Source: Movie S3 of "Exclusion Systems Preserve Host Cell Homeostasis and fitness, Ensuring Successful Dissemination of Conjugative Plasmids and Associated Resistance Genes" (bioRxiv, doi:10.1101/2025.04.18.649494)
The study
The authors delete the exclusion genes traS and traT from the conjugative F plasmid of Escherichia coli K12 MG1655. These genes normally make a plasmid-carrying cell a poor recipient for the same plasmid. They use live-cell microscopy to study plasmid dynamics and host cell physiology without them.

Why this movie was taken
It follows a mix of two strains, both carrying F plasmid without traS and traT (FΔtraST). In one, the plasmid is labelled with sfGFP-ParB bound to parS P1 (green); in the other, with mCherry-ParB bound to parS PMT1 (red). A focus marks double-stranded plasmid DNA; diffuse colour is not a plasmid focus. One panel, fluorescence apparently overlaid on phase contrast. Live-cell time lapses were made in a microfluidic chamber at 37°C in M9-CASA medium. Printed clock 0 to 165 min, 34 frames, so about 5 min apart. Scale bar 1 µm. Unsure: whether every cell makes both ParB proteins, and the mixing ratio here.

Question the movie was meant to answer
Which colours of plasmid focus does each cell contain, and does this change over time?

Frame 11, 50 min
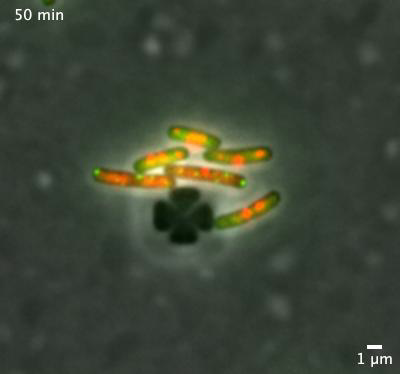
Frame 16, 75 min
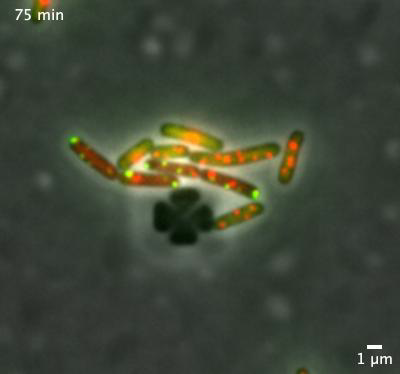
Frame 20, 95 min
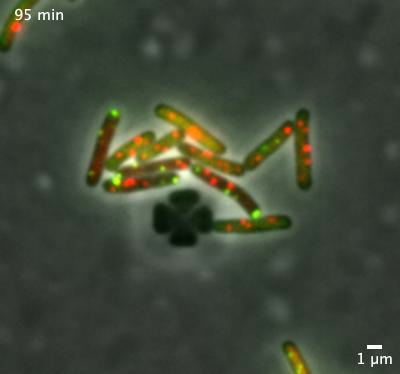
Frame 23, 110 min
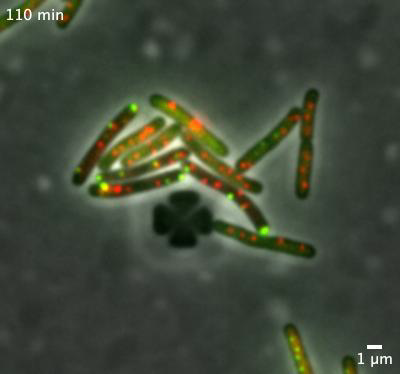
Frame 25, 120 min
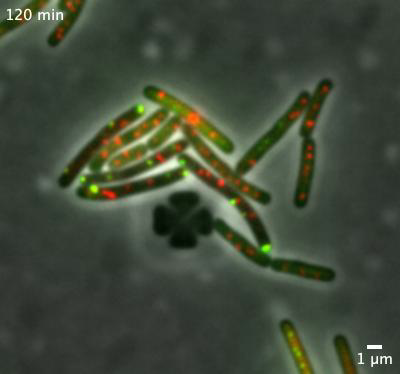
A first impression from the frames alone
The division block does not follow directly from first acquisition: the earliest recipient still divides about 40 min later, nearly on time. Seen: the first recipient shows an mCherry-ParB focus at 40 min, then two or more, and still separates by about 80 min. That is only about 5–10 min after its sister lineage, which divides by 70–75 min. Only the next generation fails to divide, lengthening to about 11–14 µm. The outer sister shows its mCherry focus only at 105–110 min, when it is already about 30–40 min old. Inference: one entry and establishment seems not enough to stop septation. A cumulative effect fits better, such as repeated re-entry of single strands once all neighbours are donors, or slow stress from two co-resident replicons. The alternative is that the first recipient was already committed to division when DNA entered. This order of events separates single-entry from repeated-transfer models, which endpoint cell lengths cannot do.

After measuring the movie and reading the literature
One cell divided after first visible plasmid arrival
Of four bacteria whose first visible second-colour plasmid could be dated, one divided 25–40 minutes later and three did not divide again during the film, so the film does not show that a first arrival leaves division unharmed.

The claim was that a first arrival of foreign plasmid does not stop division, because the earliest recipient still divided. For that one cell it is true. Across the four cells whose first foreign focus can be dated, it is one of four.

The earliest recipient, R, has a faint candidate spot at 40 min that is no stronger than the uneven red of its sister L. It becomes clear at 50 min. R divides at 75–80 min and L at 70–75 min, so the interval is 25–40 min. 'Nearly on time' cannot be judged, as mCherry cells nearby take from about 55 to over 100 min.

All four daughters of L and R grow from about 4 µm to 11.3–14.2 µm without dividing by 165 min. Two of them were probably born with red foci. The other two gained their first clear one after birth: Li within about 5 min, Lo at about 30 min of age and 5.9 µm long. Neither divided. The fourth datable cell, D, belongs to the mCherry lineage. It shows green foci from about birth to 105 min, and it too never divides, while its sister, without a clear green focus, does. The first reader said that a failure of the first division in many lineages would refute the idea. Three of four is not many, but it points that way.

One count weakens my reading. A lower mCherry cell had a single weak green peak at 85 min and divided at about 115 min; if real, it makes two dividing cases in five. D's foci also fade after 105 min, and its mother had weak green peaks.

The colours cannot decide between one entry and many. Transfer between same-colour cells leaves no trace, and the source measures 1.31 transfers per cell per hour in clonal cultures. One-colour cells filament in Movie S2, but not with SDS or without traI or traA. Several foci in R need no second entry, since F duplicates about every 10 min in new hosts.

What fits the four cells is timing: the late arrival was followed by division, the three earlier ones were not. Commitment to division is inferred; replication was not marked and entries were not counted. Chance in one microcolony remains possible.

The source shows this field as Fig. 4A without timing divisions, reports that filamentation persists without SOS, and already argues that stress accumulates. PMC9849209 followed first-time recipients to division with exclusion intact. What remains is a small new case of a known kind. Counting Ssb entry foci against cell age and division would test it.

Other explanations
1. Cumulative dose of entries (the first reader's model). For: source filamentation needs transfer and its Discussion argues that stress accumulates. Against here: 3 of 4 cells failed their first division after first visible focus, the outcome the first reader named as refuting (though hidden same-colour entries mean the dose was unknown in all 4). R's several foci can come from plasmid replication, about 10 min per duplication (PMC9849209). About 30%.
2. Two co-resident replicons. For: D stops, its sister does not. Against: one-colour cells filament; source finds unchanged plasmid-to-chromosome ratio. About 5%.
3. Chance: division is erratic in this population and foci are incidental. For: wide range of cycle times, one microcolony. About 10%, and not excluded.
4. Wrong dating or ownership of R's focus. The 40-min spot fails the sister control; from 50 min the signal stands. Under 5%.
5. SOS block. Against: long lexA3ind− cells with low PsulA signal in Fig. 3C. Unlikely.

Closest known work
Nearest: PMC9849209 (opened in passages; same laboratory). Same: cells divide after a first mCh-ParB focus; focus 4 ± 1.6 min after ssDNA; duplications about 10 min apart; 40% receive further strands; entry at any cycle stage. Differs: exclusion intact, plasmid-free recipients, no follow-up of filamentation in the passages read. Left as new: only the outcome by lineage in 4 cells without exclusion.
PMC13717191 (opened in passages): repeated secretion contact harms unshielded recipients; RK2, populations, no lineages.
PMC10126158 (opened in passages): acquisition cost is mainly lag; colonies, no exclusion mutant.
PMC7919528 and PMC4213011: abstract openings only; transient acquisition cost, and growth during chronic DNA breaks.

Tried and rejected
Peak/median red for dating: focus-free L scores as high as R until 50 min; replaced by local prominence against L. mCherry cells as an 'on time' standard: too variable. D's sister as a strictly single-plasmid control: no clear green focus, but strong diffuse green could hide weak ones. Lower-right mCherry cell: one peak of 18 at 85 min only, not counted as acquisition; it divided at about 115 min, and if it were real it would be a second dividing case (2 of 5). Ri and Ro: probably born with foci, so not counted. Septum scan at 165 min: confounded by overlap and compression. Movie S1: viewed every sixth frame, not tracked.

